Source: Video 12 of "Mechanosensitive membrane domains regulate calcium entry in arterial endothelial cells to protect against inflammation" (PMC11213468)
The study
The authors grow monolayers of human aortic endothelial cells (HAECs) in flow chambers, expose them to laminar flow, and study calcium signalling, the plasma membrane and inflammation, including the role of the calcium-permeable ion channel TRPV4.

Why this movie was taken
It tests the role of membrane cholesterol and whether TRPV4 can be activated without it. HAECs expressing the calcium sensor GCaMP (green, brighter when calcium rises) were aligned by 48 h of flow, then depleted of cholesterol with methyl-β-cyclodextrin (MβCD) before filming. Flow (20 dynes/cm2) continues during the recording. At 20 min the TRPV4 agonist GSK101 (10 nM) is added to the flowing medium. Single panel, widefield fluorescence, with a clock in minutes from 0 to 30; the methods give one image every 3 s, but the file may hold fewer distinct frames. Scale bar 50 µm. The flow direction is not marked in the frames supplied.

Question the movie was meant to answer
What calcium activity, if any, do cholesterol-depleted cells show under flow before and after GSK101, and where in the cells?

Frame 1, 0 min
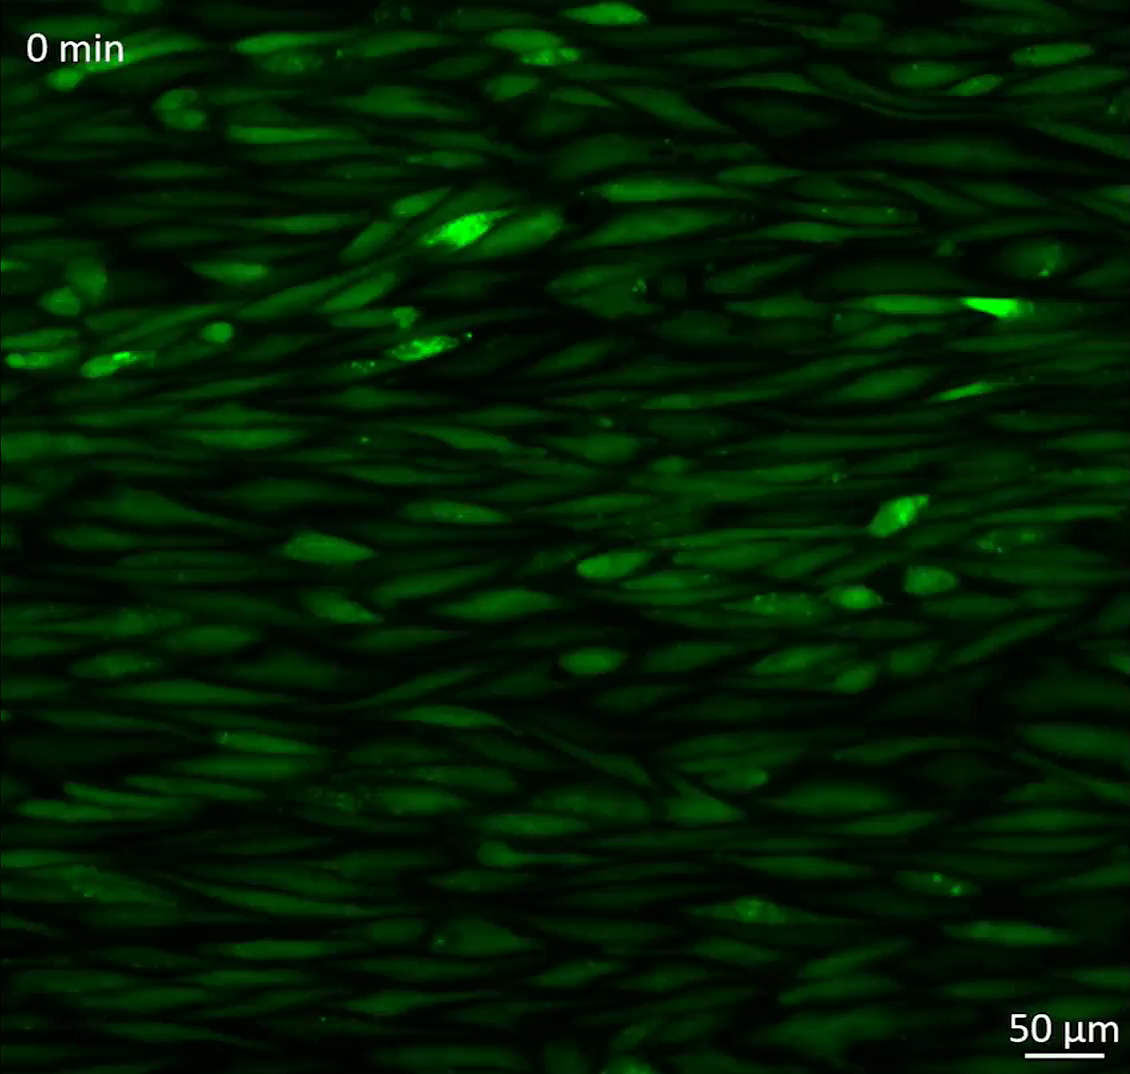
This is a confluent sheet of human aortic endothelial cells, the lining that senses blood flow in an artery. Two days of shear have left most cells as slender spindles sharing one long axis, and that alignment has survived cholesterol removal. In other work, flow makes endothelial cells raise cytosolic calcium through entry channels such as TRPV4, through ATP release and purinergic receptors, and from internal stores, which feeds nitric oxide production and other flow responses. Cholesterol-rich membrane, including caveolae, is thought to organise this machinery. MβCD extracts that cholesterol, so the first 20 min ask whether flow alone still evokes calcium signals; GSK101 then asks whether TRPV4 can still open when driven chemically.

At the start, most cells hold a low, fairly even GCaMP signal through the cell body, consistent with resting calcium and no sheet-wide response. A few are much brighter, including one with intense signal in a short wedge, perhaps one end of a cell. Several bright cells are short or rounded, so they may be stressed, loosely attached or overloaded with calcium. Small puncta in some cells are probably sensor held in vesicles or aggregates. One frame cannot separate high calcium from high sensor expression or cell thickness; only change over time can.

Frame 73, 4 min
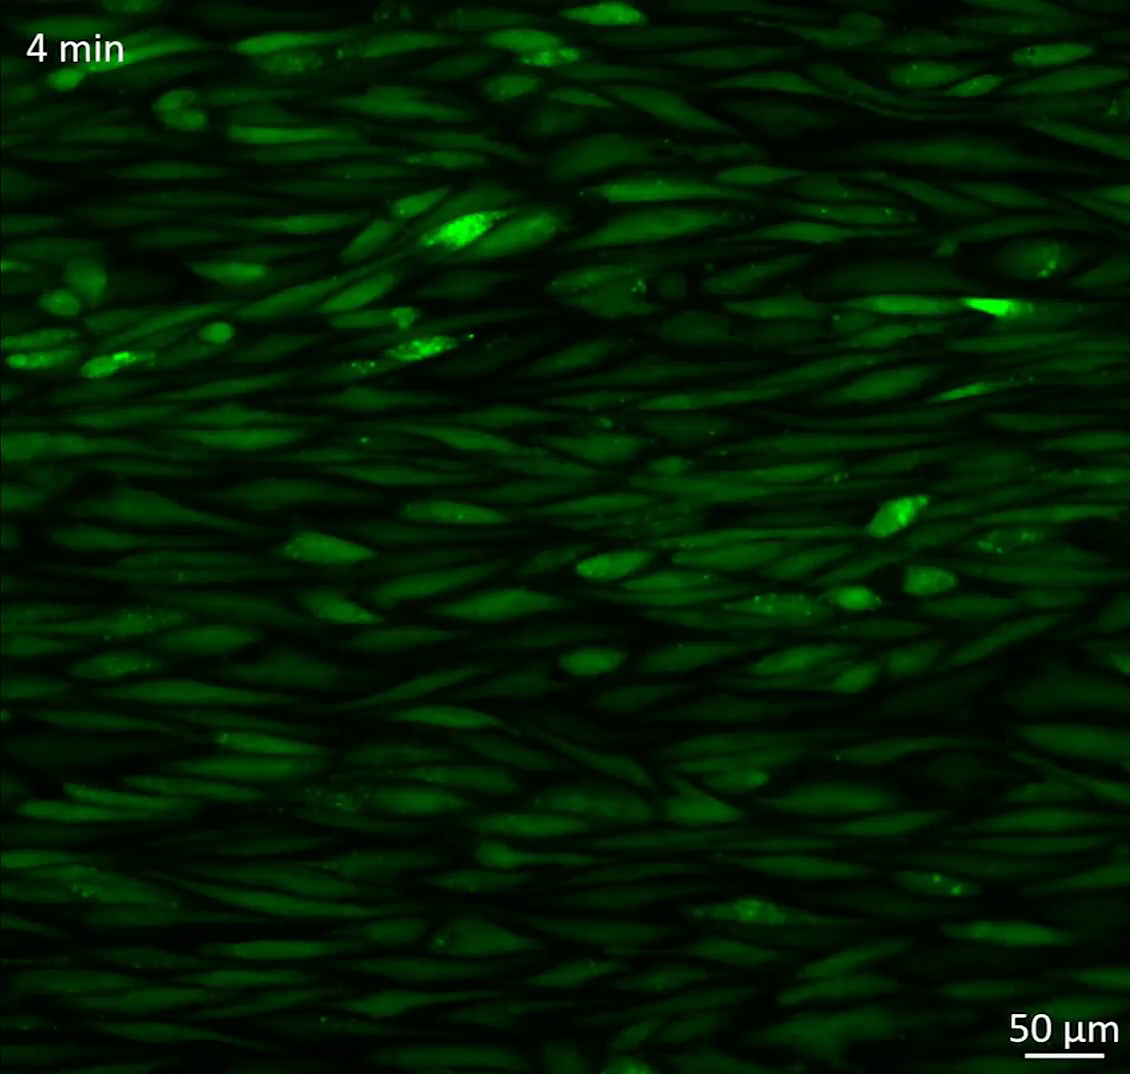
The cholesterol-depleted cells stay almost silent under continued flow: over these 4 min no cell body flashes and no wave passes between neighbours. The one exception is tiny: at 3 min a compact spot of GCaMP signal lights at the very tip of a single spindle in the middle of the sheet and is almost gone 20 s later. It could be a very local calcium entry or release, or a sensor-loaded vesicle passing through. All other spindles hold nearly the same low, even signal, so calcium entry and release are probably balanced by pumping out of the cell and back into stores. This fits loss of flow-evoked signalling when cholesterol is removed, but the movie has no untreated cells for comparison, and its images come about 20 s apart, so shorter transients could be missed.

The brightest cells do not spike. The intense wedge dims by about 6% and one slender cell near it by about 13%, while the sheet as a whole stays level. Calcium spikes usually decay within seconds to a minute or so, so this slow course favours high sensor content, thickness or chronically raised calcium over active signalling; bleaching or focus could add to the dimming. The sheet remains aligned and attached, with no sign of widespread calcium overload from MβCD.

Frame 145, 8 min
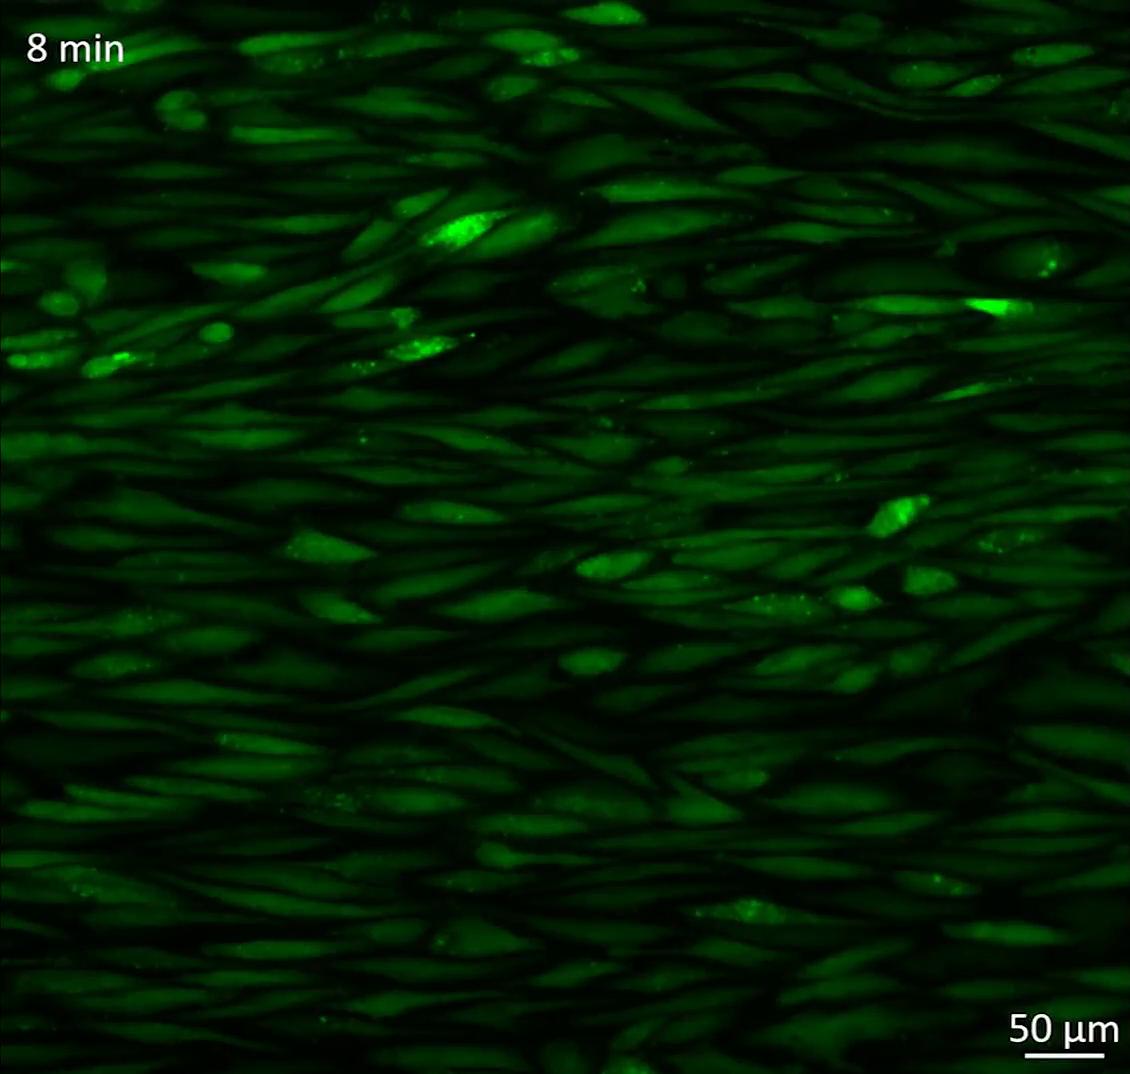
The cholesterol-depleted endothelium remains quiet through its eighth minute of filmed flow. No spindle flashes and no signal passes to a neighbour; the GCaMP signal stays low and even, so cytosolic calcium is probably still held near rest. The only change is a faint patch near 6 min, in the dark space beside a speckled cell, which is gone 20 s later; it may be the end of a cell with little sensor, or a fragment resting there. Longer silence makes it less likely that the first minutes simply fell between spikes, though it cannot tell whether TRPV4 stays closed, ATP release or store release fails, or cells have adapted to 48 h of shear.

The intense wedge and the slender cell beside it keep fading slowly, by roughly 15% since the start, while ordinary spindles stay level. A smooth decline over minutes is not a calcium spike; it fits bleaching of very bright cells, slow loss of sensor or a slow fall from raised calcium. Small puncta shift or grow slightly within a few cells while the surrounding cytoplasm stays even, which fits sensor-loaded vesicles or aggregates being moved around better than local calcium release. The cells stay attached and aligned, so the silence is not explained by visible loss of the monolayer.

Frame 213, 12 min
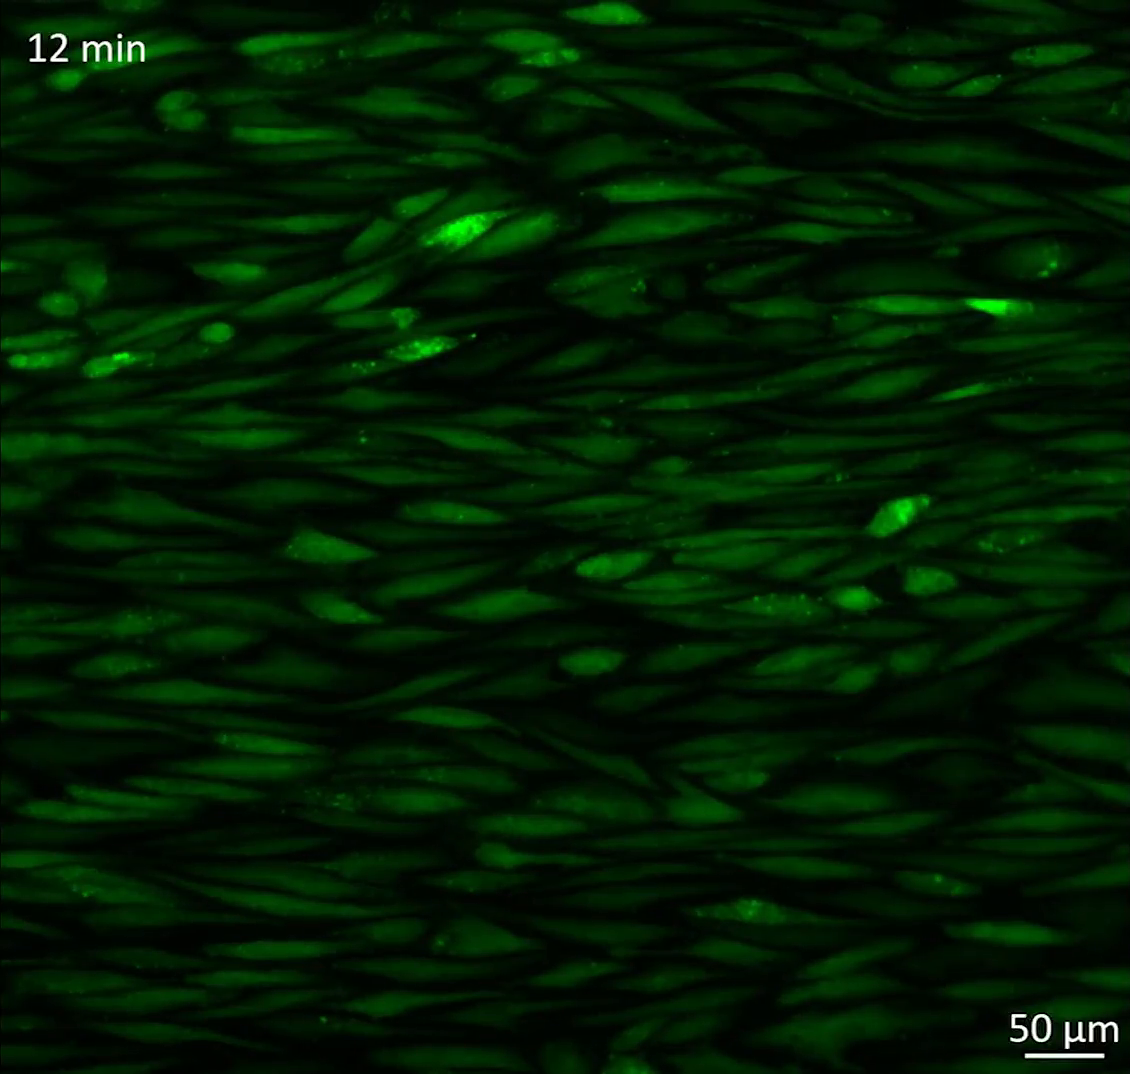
The cholesterol-depleted endothelium did not visibly change its calcium activity between 8 and 12 min. Under continued shear, no spindle or cell end lights up and fades, no signal spreads to a neighbour, and the bright wedge and rounded cells keep nearly the same GCaMP level.

The lack of any returning activity suggests that whatever holds these cells quiet is stable on this timescale. That would fit a lasting membrane change, since cells probably need longer than a few minutes to restore extracted cholesterol by synthesis or uptake. The lack of a gradual rise also argues against MβCD having left the membrane broadly leaky to calcium. What remains untested is whether these cells can still raise calcium and whether their sensor can report it; a response to GSK101 would show both, and would place the defect upstream of channel opening rather than in loss of TRPV4 itself.

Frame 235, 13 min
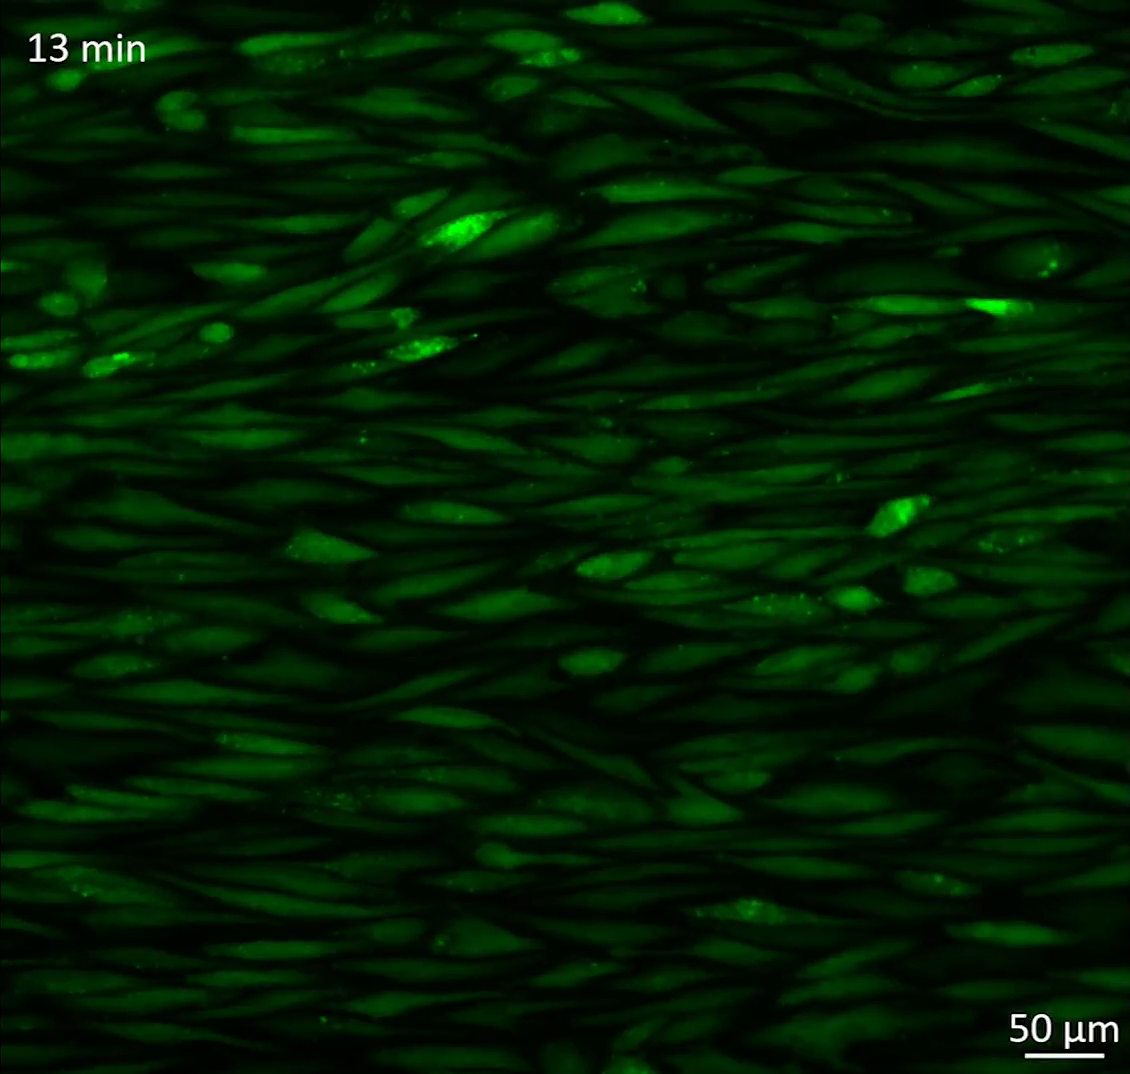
The cholesterol-depleted sheet remains largely quiet under flow, but one site lights up briefly. Between 12 and 13 min, a short, intense GCaMP signal appears at one end of an obliquely lying spindle, below the rounded bright cells, while the rest of that spindle and its neighbours stay dim. It is about 33 µm long, lies along the spindle's own axis, is present in a single image and is back at baseline 20 s later.

This is probably a local calcium transient: channels at that end open, or nearby stores release, and pumps clear the calcium before it fills the cell. In other work, shear makes endothelial cells release ATP in caveolae-rich membrane, calcium entry starts at those sites, and MβCD or loss of caveolin-1 abolishes the release [PMC6297820]; a little of this activity may have survived here. A bright fragment is less likely, because anything swept along by 20 dynes/cm2 would probably smear or leave the field at once, while this signal is sharp and lines up with the cell; a fragment that stuck for a few seconds is still possible. Silence is therefore near-complete rather than certain, and repeated firing at this site would favour calcium signalling.

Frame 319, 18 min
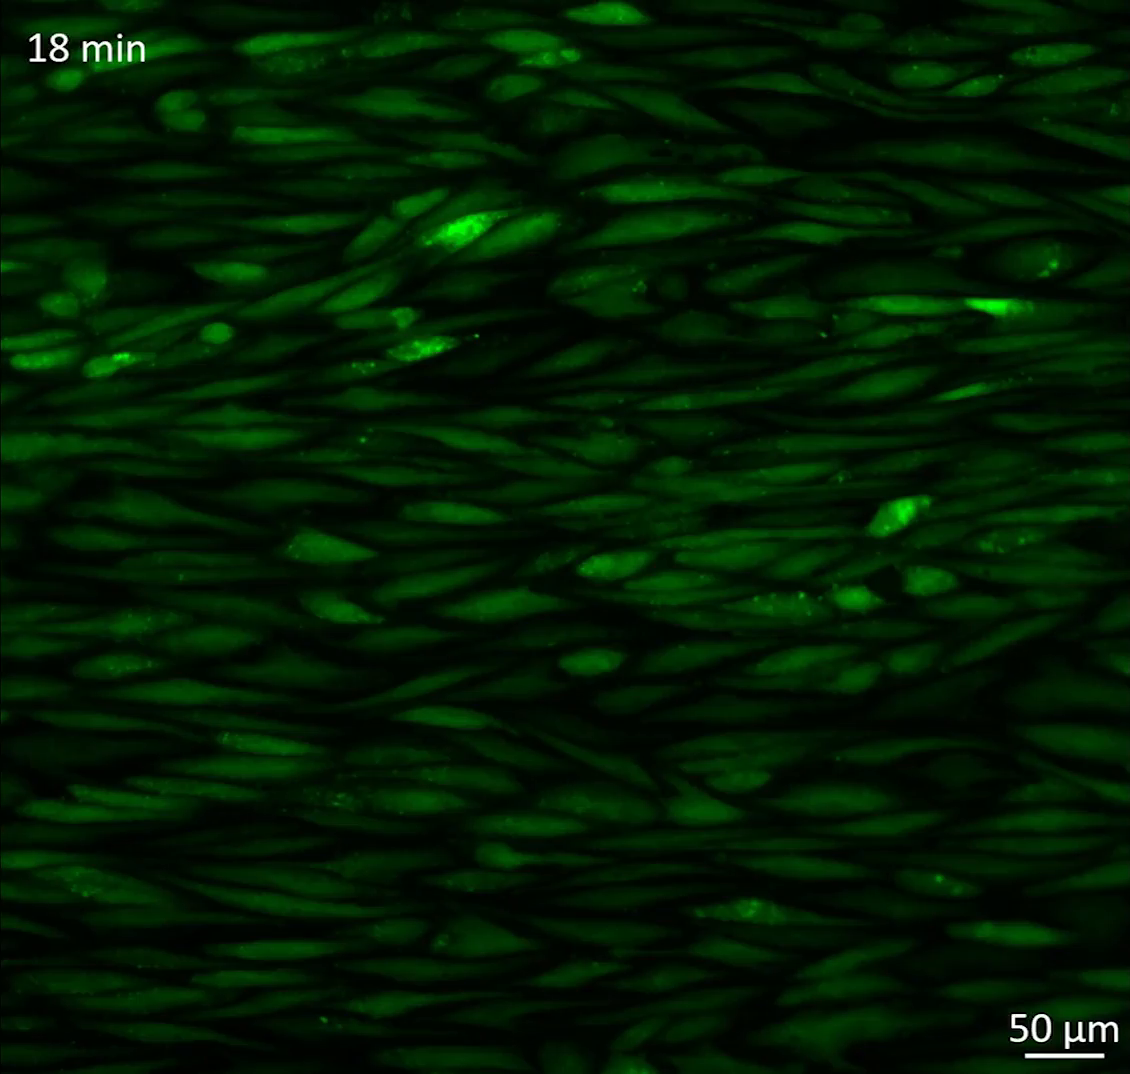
The cholesterol-depleted endothelium stays quiet from 13 to 18 min, with GCaMP low and even in the aligned spindles and no wave or lasting rise at any cell end. The spindle end that lit up briefly before does not fire again in any image of this interval. That fails to confirm it as a repeating calcium site but does not exclude it, since images come about 20 s apart and a transient lasting seconds could fall between them.

The wedge goes on dimming slowly, now by about a fifth since the start, and the rounded bright cells change little; their neighbours show no response to them. If these cells are stressed, they are not visibly triggering a calcium response in the sheet, for example by releasing ATP.

Shear alone has therefore evoked almost no visible calcium activity, and cytosolic calcium is probably still near rest. This steady baseline means that a clear rise after GSK101 at 20 min could be attributed to the agonist rather than to slow drift or a gradually leaking membrane.

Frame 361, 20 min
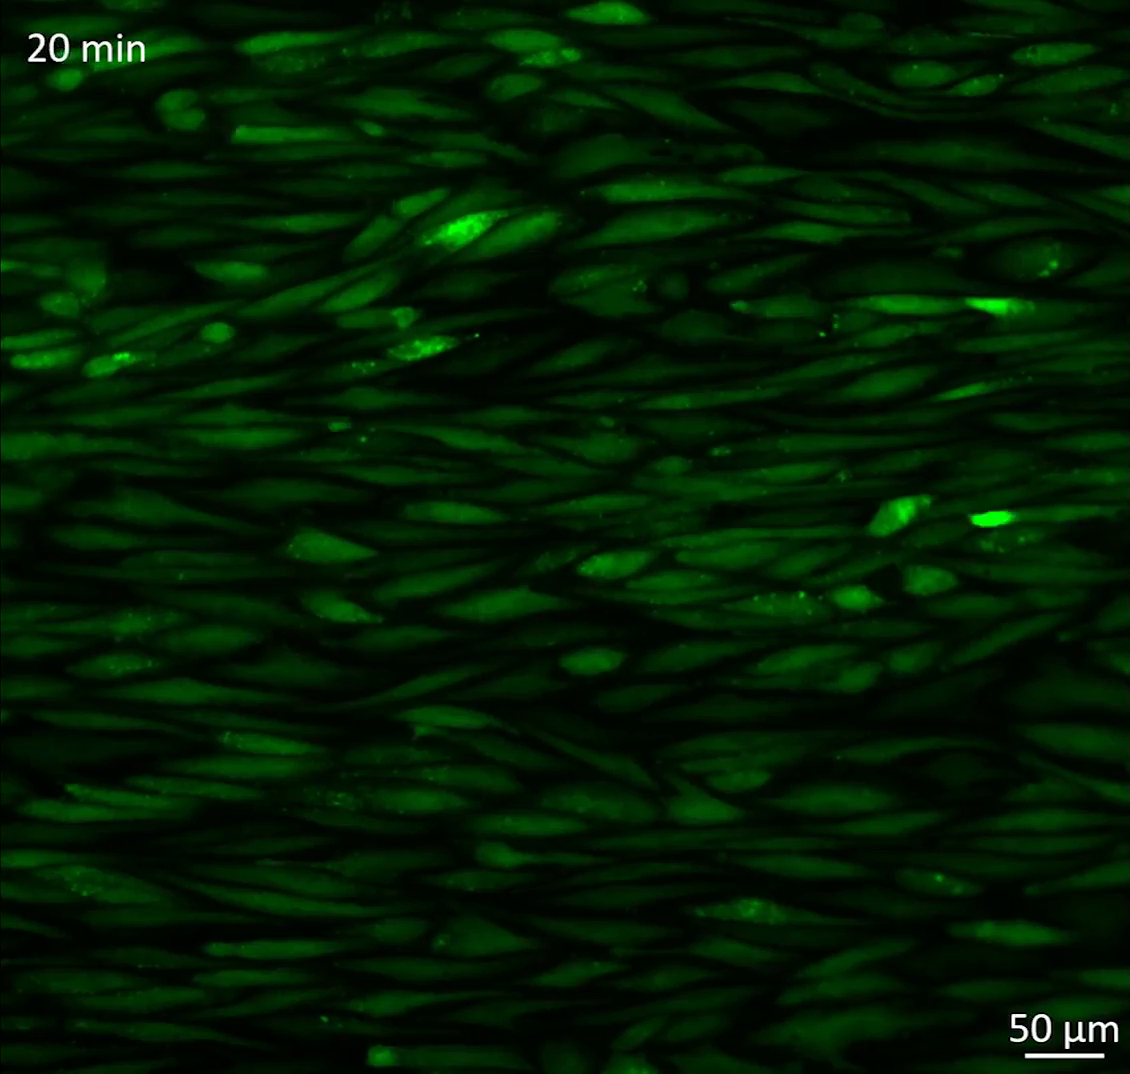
The cholesterol-depleted endothelium now starts to signal abruptly: after quiet through the 19th minute, about fourteen separate sites light up in a single image at 20 min, when GSK101 enters the flow, where the image 20 s earlier showed none. The strongest is a compact, intense GCaMP signal beside the bright rounded cell, about 26 µm long at one end of its spindle. Weaker ones appear at the tips of spindles scattered over the whole sheet, including one in line with the wedge and another near the lower edge, while most cell bodies stay dim.

GSK101 is probably opening TRPV4 at these ends, where calcium enters faster than it can spread or be pumped out; local store release could amplify it. Most sites whose cell body can be made out are at the same end of their spindles, suggesting polarised channels or coupling, though flow direction is unknown. Scattered onset favours independent responses to an arriving drug over relay between neighbours, although a wave faster than the 20 s between images could not be seen.

The response shows that the sensor works and that agonist-responsive channels remain, so the silence under shear more likely reflects poor activation by flow than loss of TRPV4. A disturbance from switching medium remains possible, so continued firing matters.

